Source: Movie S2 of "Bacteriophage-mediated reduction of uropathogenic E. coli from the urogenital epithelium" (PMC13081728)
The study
The authors test whether bacteriophages (viruses that infect bacteria) that target uropathogenic E. coli affect this bacterium on human vaginal and bladder epithelial cells in culture and in the mouse vagina.

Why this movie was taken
It belongs to the part asking how the phage ΦHP3 behaves around host cells. It shows cultured human bladder carcinoma cells (HTB-9, also called 5637). Green: ΦHP3 labelled with the nucleic acid dye SYBR-Gold. By the colour code of the related still images, blue is Hoechst (nuclei) and magenta/purple is wheat germ agglutinin (cell membranes). The green arrow was added by the authors. No bacteria are mentioned in the movie caption. Confocal microscope, 60× oil objective, single panel; imaging began immediately after phage was added. The methods give 30-s intervals for 10 min, but the file has 15 frames with a printed clock from 00:00 to 00:14, units not given, so the real frame interval is unsure. Scale bar 10 µm.

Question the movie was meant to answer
How do the labelled phage particles behave relative to the bladder cells over the recording?

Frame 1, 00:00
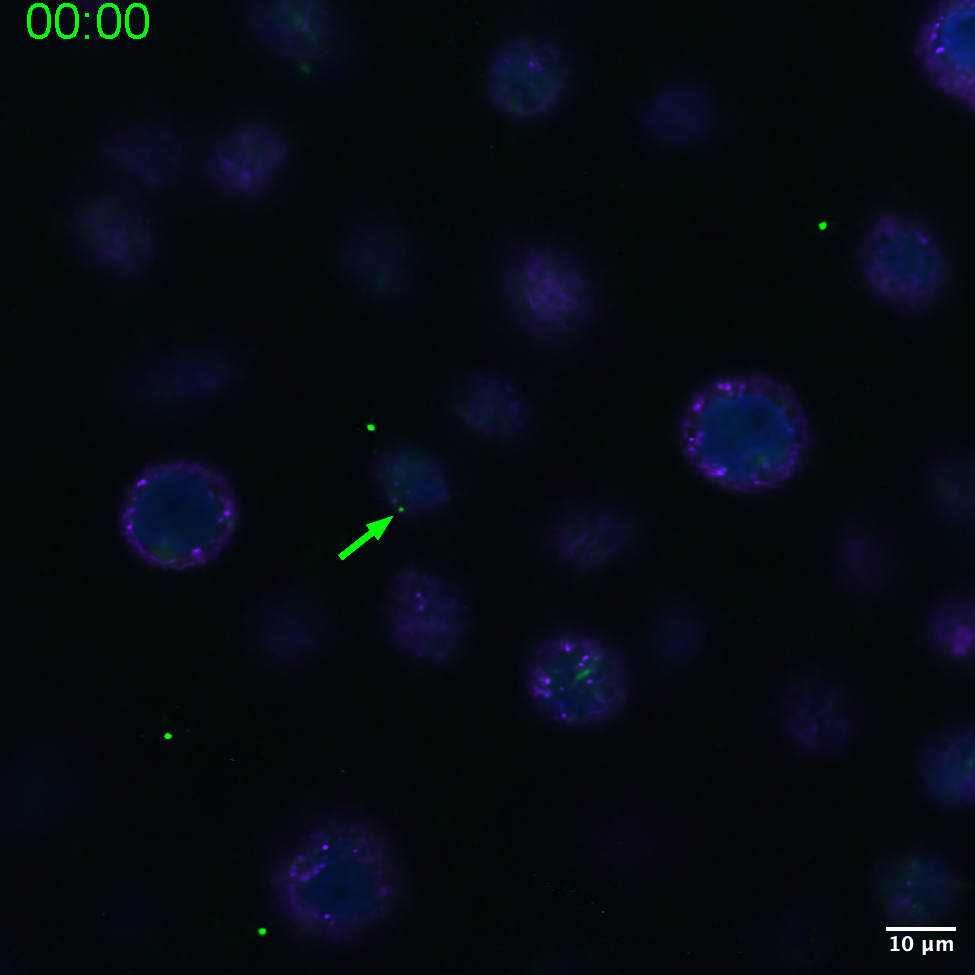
The system pairs human bladder carcinoma cells with a virus that cannot replicate in them. ΦHP3 infects E. coli; related T4-like phages recognise bacterial surface molecules such as lipopolysaccharide, which human cells do not make. A phage meeting these cells could therefore drift past, stick nonspecifically to the glycan-rich surface, or be carried inside by endocytosis or macropinocytosis, as reported for phages in other epithelial cells. The movie probes which of these happens.

At the start, the cells are rounded and mostly separate. Those cut near their middle are about 16 µm across, with a large Hoechst-stained nucleus inside a thin rim of cytoplasm. Wheat germ agglutinin, which binds sialic acid and N-acetylglucosamine, marks this rim and bright puncta within it, probably endocytic vesicles that have already taken up the lectin. The smaller, fainter profiles are probably cells cut near their top or bottom.

Four bright SYBR-Gold spots lie in the medium between cells, while the weaker, arrowed one sits at the edge of a cell. A single phage is about 0.1 µm, so the brightest spots may be clumps. One plane cannot tell whether the arrowed phage is bound, internalised or merely nearby. Diffuse SYBR-Gold signal inside cells could be free dye on host nucleic acid, so it is not evidence of uptake.

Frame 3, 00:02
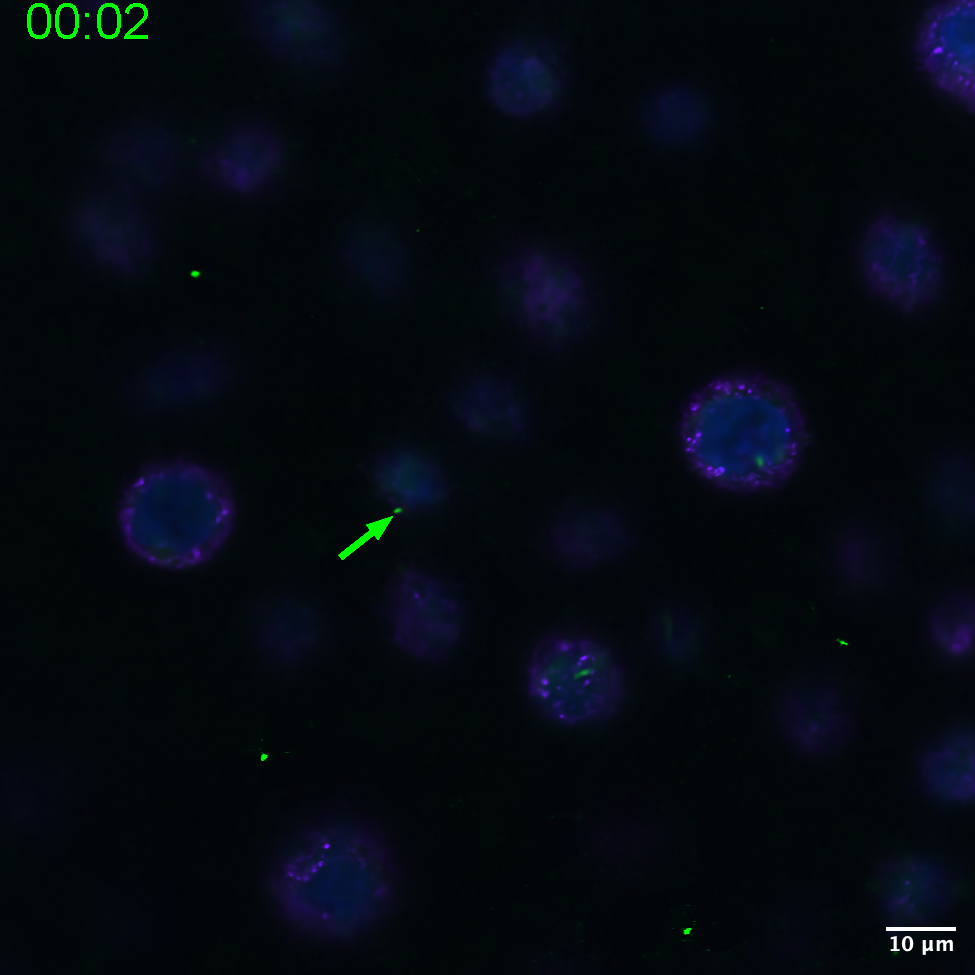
Free phages diffuse through the medium, while the arrowed one is probably held at the surface of its cell. None of the four bright SYBR-Gold particles seen between cells at the start can be matched to a position one frame later, and each frame shows a different set. A freely diffusing 0.1 µm particle should move several micrometres in a second and leave a thin optical section even sooner, so this turnover fits Brownian motion whichever frame interval is right.

The arrowed phage is present in all three frames at the same cell edge. It shifts by only about half a micrometre, much of it shared with a slight drift of the cells. This makes a chance passer-by unlikely and favours attachment, probably a weak, nonspecific contact with surface glycans. A particle trapped just beneath the membrane would look similar, so uptake remains open.

The SYBR-Gold signal inside some cells brightens and fades between frames, so it still does not demonstrate phage entry.

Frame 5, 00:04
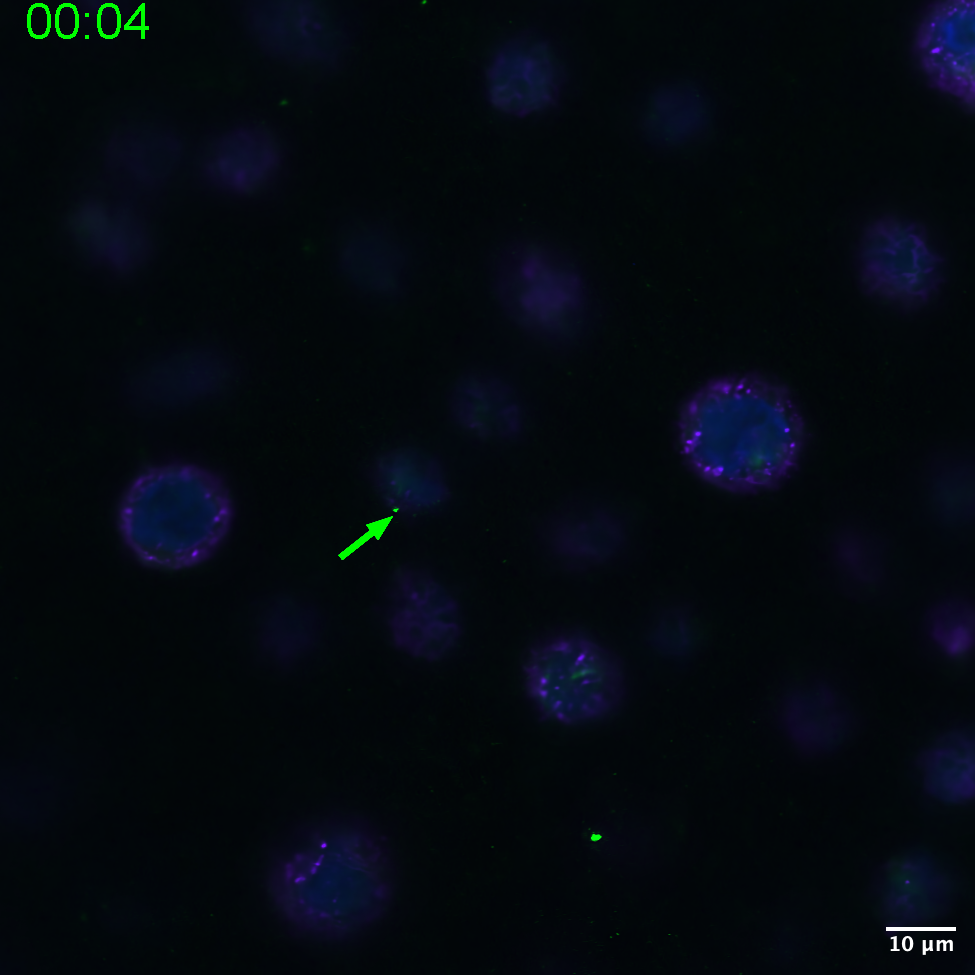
The arrowed phage is still held at its cell while the free pool keeps exchanging. It appears in both new frames at the same cell edge, moving only about 0.2 µm, roughly the drift of neighbouring cells. Its total signal drops at 00:03 and partly returns at 00:04, when the spot is smaller than at 00:02 but its centre is at least as bright. Slight movement through the focal plane explains this better than bleaching or uptake, and the phage has not moved inward.

In the medium, bright particles fall from three at 00:03 to one at 00:04. That one lies about 8 µm from a bright particle in the preceding frame, so it could be the same clump diffusing or a new arrival; the fall is not evidence of capture by cells.

Wheat germ agglutinin puncta inside the cells rearrange slightly, consistent with vesicle traffic. In cells cut near their top or bottom the puncta are also fading, however, so the focal plane is probably creeping relative to the cells and may cause part of this change. The streaky SYBR-Gold signal in one of these smaller cells is about 3 µm long, longer than a single phage, and does not clearly coincide with the puncta, so phage-carrying vesicles remain unproven.

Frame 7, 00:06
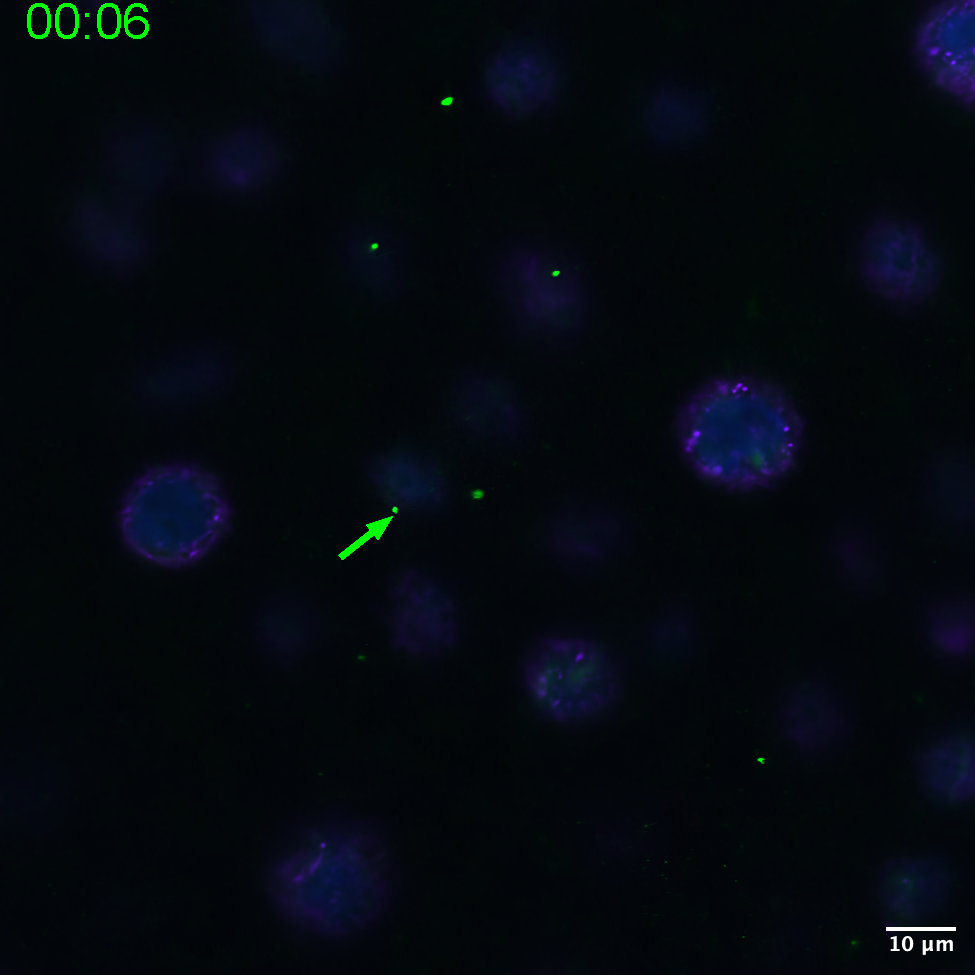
The cell keeps its hold on the arrowed phage while the free pool reshuffles. The phage stays at the same cell edge in both new frames, moving no more than about 0.2 µm, and its spot is larger and brighter at 00:06 than in any earlier frame. This argues against bleaching or uptake as the cause of the earlier dimming; a tethered particle wobbling through the focal plane is more likely.

Bright particles elsewhere go from two at 00:05, one weaker than the other, to five at 00:06, none where the previous ones were, so diffusion still supplies the plane with phage. Two of the five overlie faint, out-of-focus cells. They could be touching those cells or passing above or below them; only persistence would show binding. Another lies about 12 µm from the arrowed phage, clear of the cell.

The SYBR-Gold streak seen in a smaller cell at 00:04 has become diffuse, but the lectin signal of that cell is fading with it. The structure may simply have left focus, so its fading does not tell us whether it is a lasting compartment.

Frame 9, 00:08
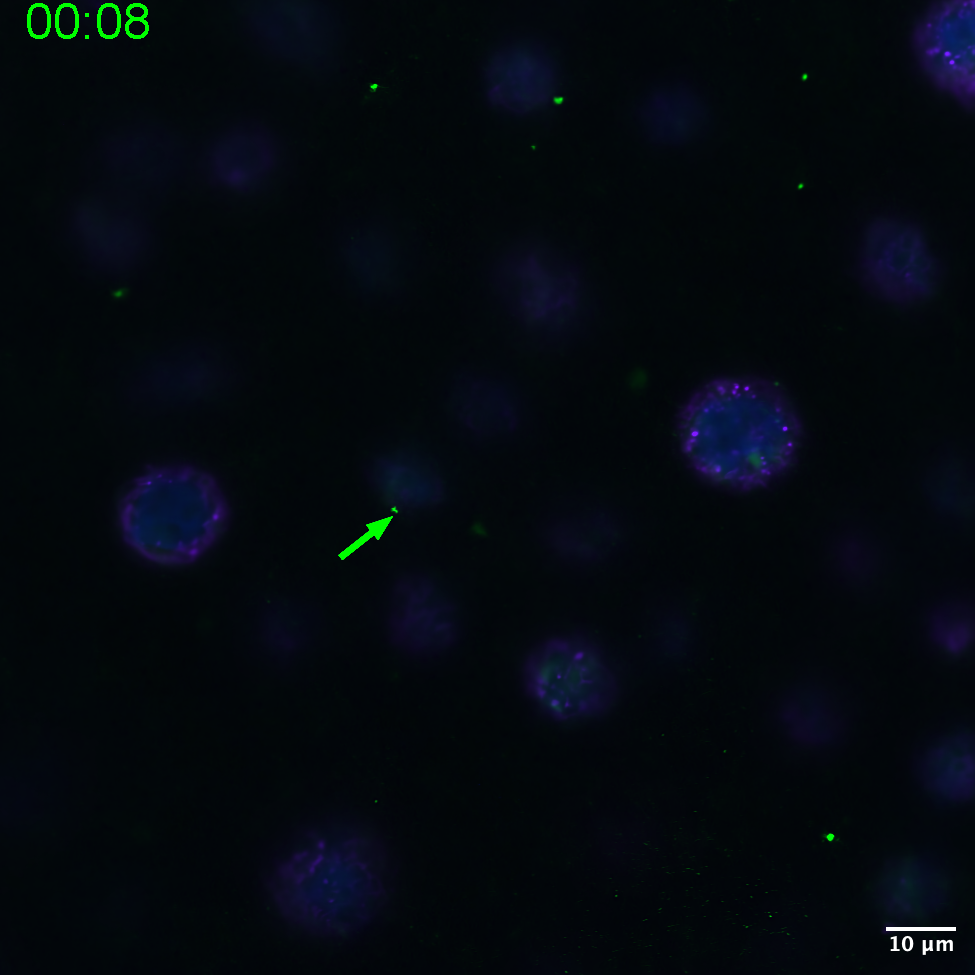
The arrowed phage stays tethered to its cell through nine consecutive frames, drifting no more than about 0.3 µm here, while other encounters come and go. Both particles that overlay faint cells at 00:06 are gone from there by 00:07, so they were probably passing above or below, or touching only briefly. A particle about 3 µm outside the large mid-plane cell at 00:07 is also gone at 00:08. Another now sits at the rim of a cell near the top, but one frame cannot show binding.

One bright particle in open medium lies within about 1 µm of its 00:06 position at 00:07, then is gone. It could be a slow clump or a coincidence, so a single-frame match is weak evidence of attachment.

Inside the large cell, a SYBR-Gold patch sharpens at 00:07 and blurs again at the same site, as it did around 00:02. This is a different structure from the streak in the smaller cell. It may be a stable structure crossing focus, either a phage- or dye-containing vesicle or stained host nucleic acid.

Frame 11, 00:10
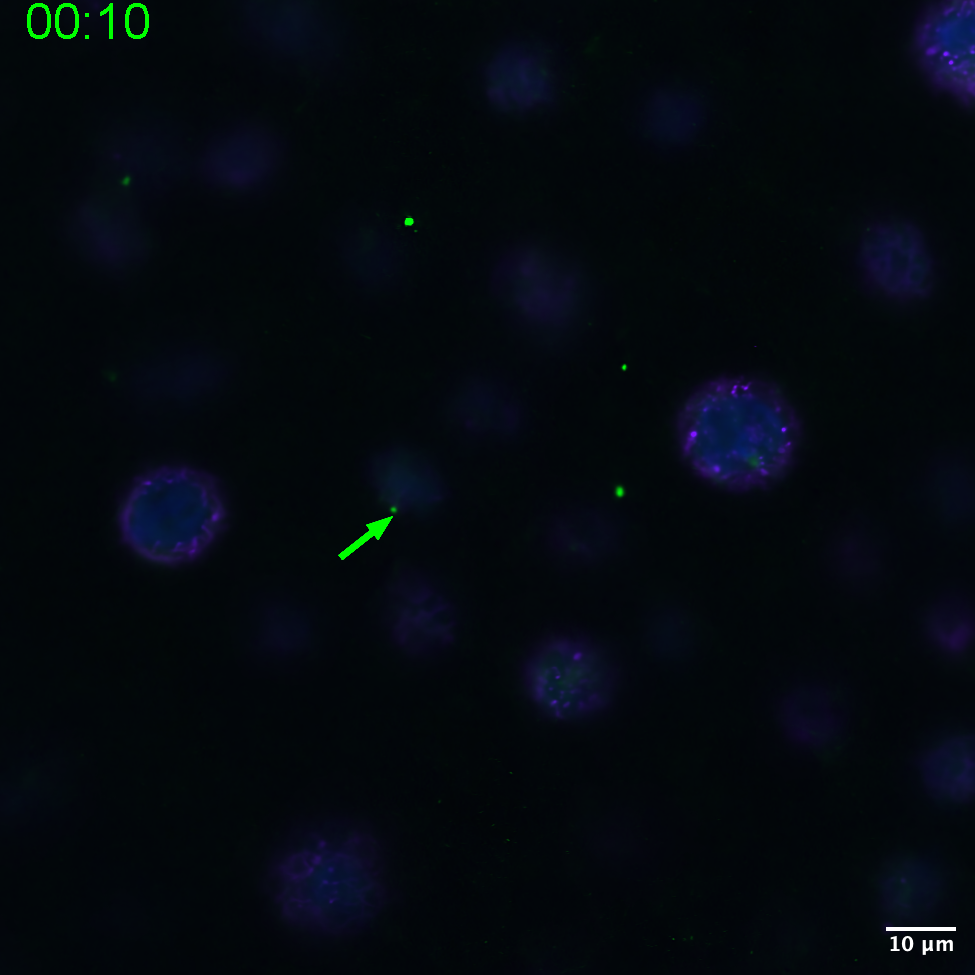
The cell still holds the arrowed phage, now through eleven consecutive frames, while another apparent contact proves short-lived. The arrowed phage moves only about 0.1 µm and stays at the same edge, with no inward progress. Its irregular spot at 00:08 becomes round in the next two frames, with a dimmer centre and no loss of spread, which fits a small departure from focus, perhaps with less wobble.

The phage at the rim of the upper cell at 00:08 is gone one frame later, so it had either touched weakly or only passed by. Stable retention is therefore rare among the encounters visible in this plane. The free pool turns over again: the sharp particles at 00:09 do not match those at 00:08 or 00:10. Two bright particles now lie near faint cells, but cannot yet be called bound.

In the large cell, the SYBR-Gold patch keeps its site at the edge of the nucleus, although it fades somewhat by 00:10. This supports a stable structure near lectin-labelled puncta, but it was already inside, so these frames do not show phage entry.

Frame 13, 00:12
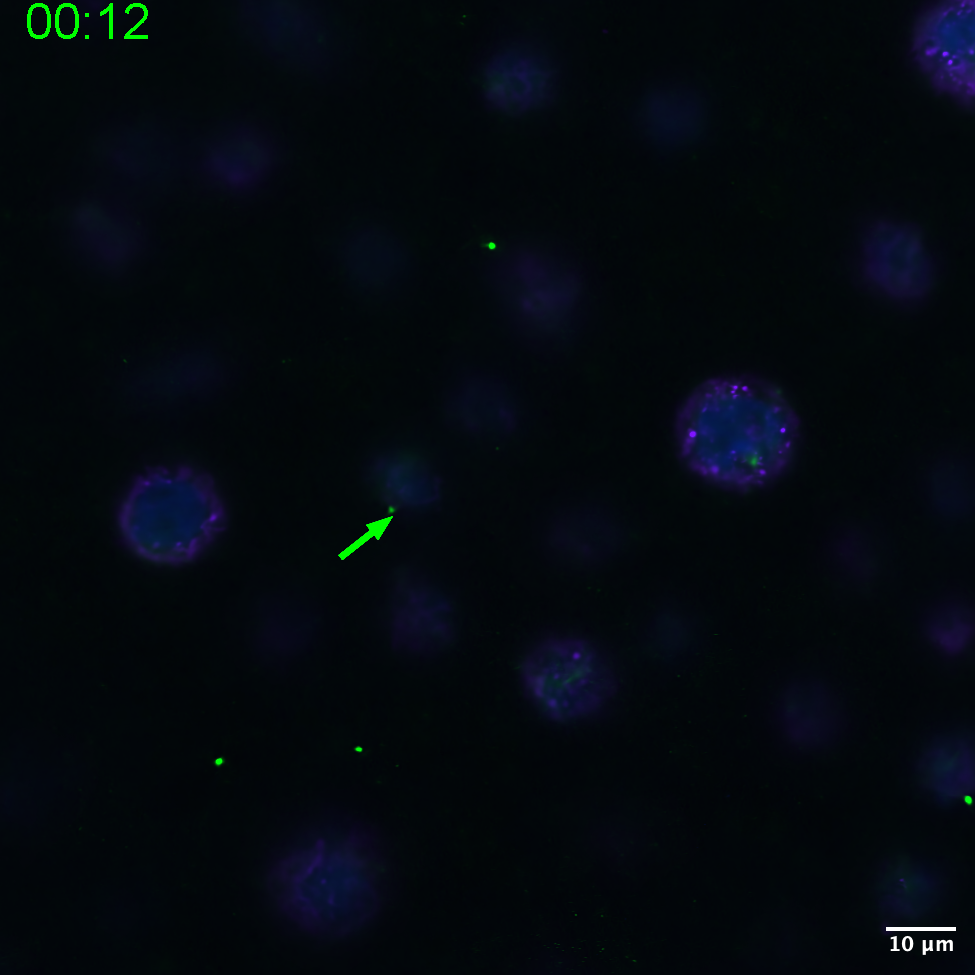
The cell keeps hold of the arrowed phage, now through thirteen consecutive frames, while diffusion empties and refills the medium around it. The phage shifts by about 0.3 µm, partly shared with a slight drift of the cells, and makes no clear inward progress, so surface tethering remains the best reading.

Neither particle near a faint cell at 00:10 was retained: no bright free particle stays in place at 00:11. Only one sharp free particle remains then, along with a blurred disc probably made by a particle above or below focus. That disc lies about 4 µm from one of the two, so it may be the same clump moving away from the cell and out of the plane. At 00:12 four bright particles appear, one at the edge of a cell and another beside a faint cell, neither yet shown to be bound.

In the large cell, the SYBR-Gold patch brightens again at its old site, countering the fading at 00:10. In the smaller cell a thin streak about 2–3 µm long reappears within about 1 µm of where it was at 00:04, which favours one structure passing in and out of focus. It is too long for one phage; dye on host nucleic acid remains possible.

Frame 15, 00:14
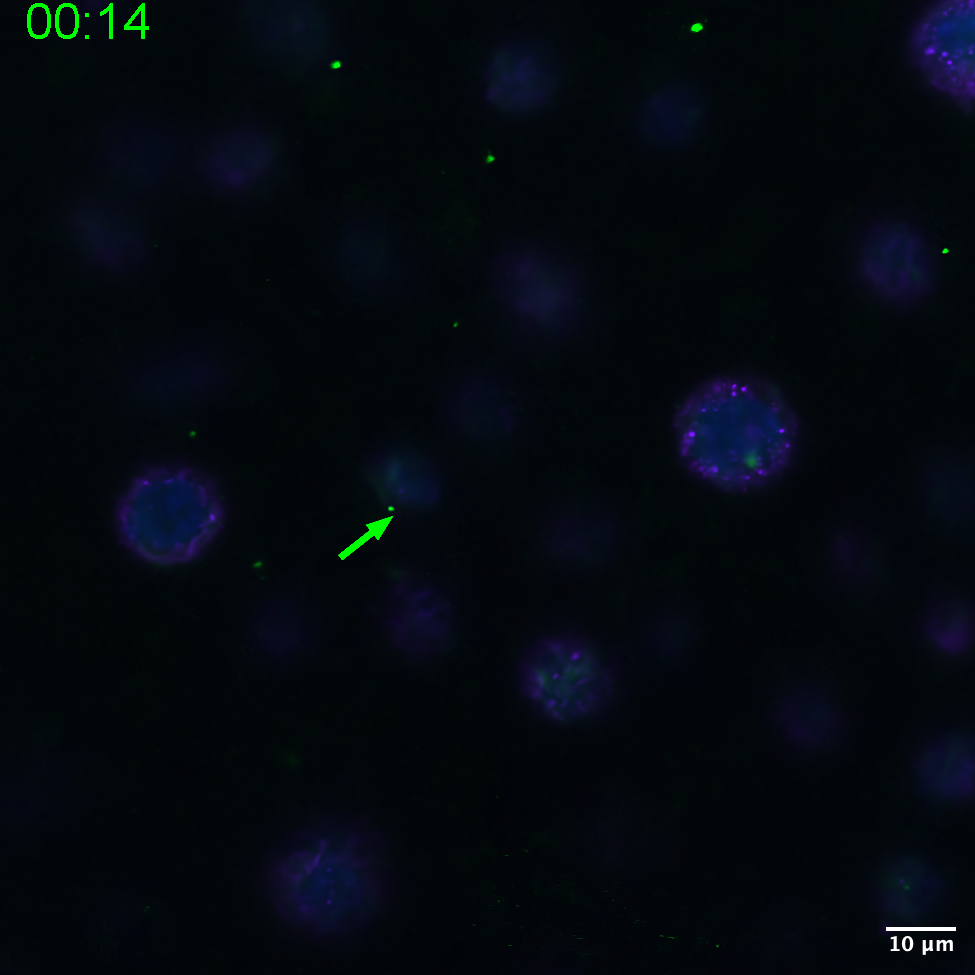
The arrowed phage ends the recording still tethered to its cell: it is there in all 15 frames, shifts by only about 0.2 µm here and never moves clearly inward. Because it was already there at the start, the movie shows retention but not attachment or entry. Weak adhesion to surface glycans remains likely; a site just under the membrane is not excluded.

Other contacts again fail to last. The particle at a cell edge at 00:12 is gone by 00:13, when another touches the outer rim of the large cell, only to vanish by 00:14. That cell did not visibly take it up: its SYBR-Gold patch lies on the opposite side, predates the contact and merely blurs.

Seven sharp free particles appear at 00:14, so the cells have not visibly depleted the phage pool. The cells keep their outlines without blebbing, though the recording is probably too short to judge toxicity.

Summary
ΦHP3 infects *E. coli* and cannot be expected to replicate in human cells, so the bladder cells can only ignore it, hold it or engulf it. Both of the first two outcomes appear here. From 00:00 to 00:14, free phages diffuse through the medium, and the bright particles in the plane turn over almost completely between frames. Particles at or over cells at 00:06, 00:08, 00:12 and 00:13 are gone one frame later. One arrowed phage stays at the same cell edge in all 15 frames. It moves about 1.4 µm in total, but neighbouring cells drift about 1 µm in the same direction, so relative to its cell it moves less than about 0.5 µm in the plane. Weak binding to surface glycans is probably what holds it. The two mid-plane cells keep lectin-labelled vesicles inside their rims and no cell blebs. Lectin puncta fade in cells cut near their top or bottom, probably because focus creeps during the first half. Seven sharp free particles at 00:14 show no visible depletion of the phage pool.

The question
The movie answers this partly. Most phages move freely and pass cells without lasting contact, while one remains at a cell edge throughout (00:00, 00:04, 00:08, 00:10 and 00:14 all show it). Retention at that cell is well supported, but the phage was there from the first frame, so its arrival was not seen. One optical plane cannot separate surface binding from a site just beneath the membrane, and the arrowed cell is itself out of focus. Because the whole field drifts together, a phage stuck to debris or matrix beside the cell would also co-move. No phage is seen entering a cell. One retained particle gives no binding frequency, and the uncertain interval prevents rates or dwell times.

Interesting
1. *Rare retention.* One phage stays while other apparent contacts end within a frame. In the companion movie of vaginal VK2 cells, by contrast, five particles stay at cell edges through all 11 frames and few free ones cross the plane. The bladder cells may offer fewer sticky patches, or phage dose, timing or field may differ. Confidence in the contrast within this movie is moderate, in the cause low. Fast 3D tracking with an outer-membrane marker, with and without glycan-removing enzymes, would test it.

2. *SYBR-Gold inside cells.* The large cell keeps a patch at the edge of its nucleus, sharpening at 00:02, 00:07 and 00:11–00:13, and a smaller cell shows a streak about 3 µm long that fades and returns near the same site. These could be phage-containing vesicles, but free dye on mitochondrial nucleic acid or RNA is at least as plausible, especially for the streak. Confidence that the patch is a stable structure is moderate. Dye-only controls, capsid-labelled phage and mitochondrial and lysosomal markers would decide.

3. *Unequal free particles.* Free particles differ in size and brightness, so some may be clumps, which could bind or enter cells differently. Confidence is low, since focus and motion also alter brightness. Electron microscopy and light scattering of the labelled stock, then filtered versus unfiltered phage, would test it.

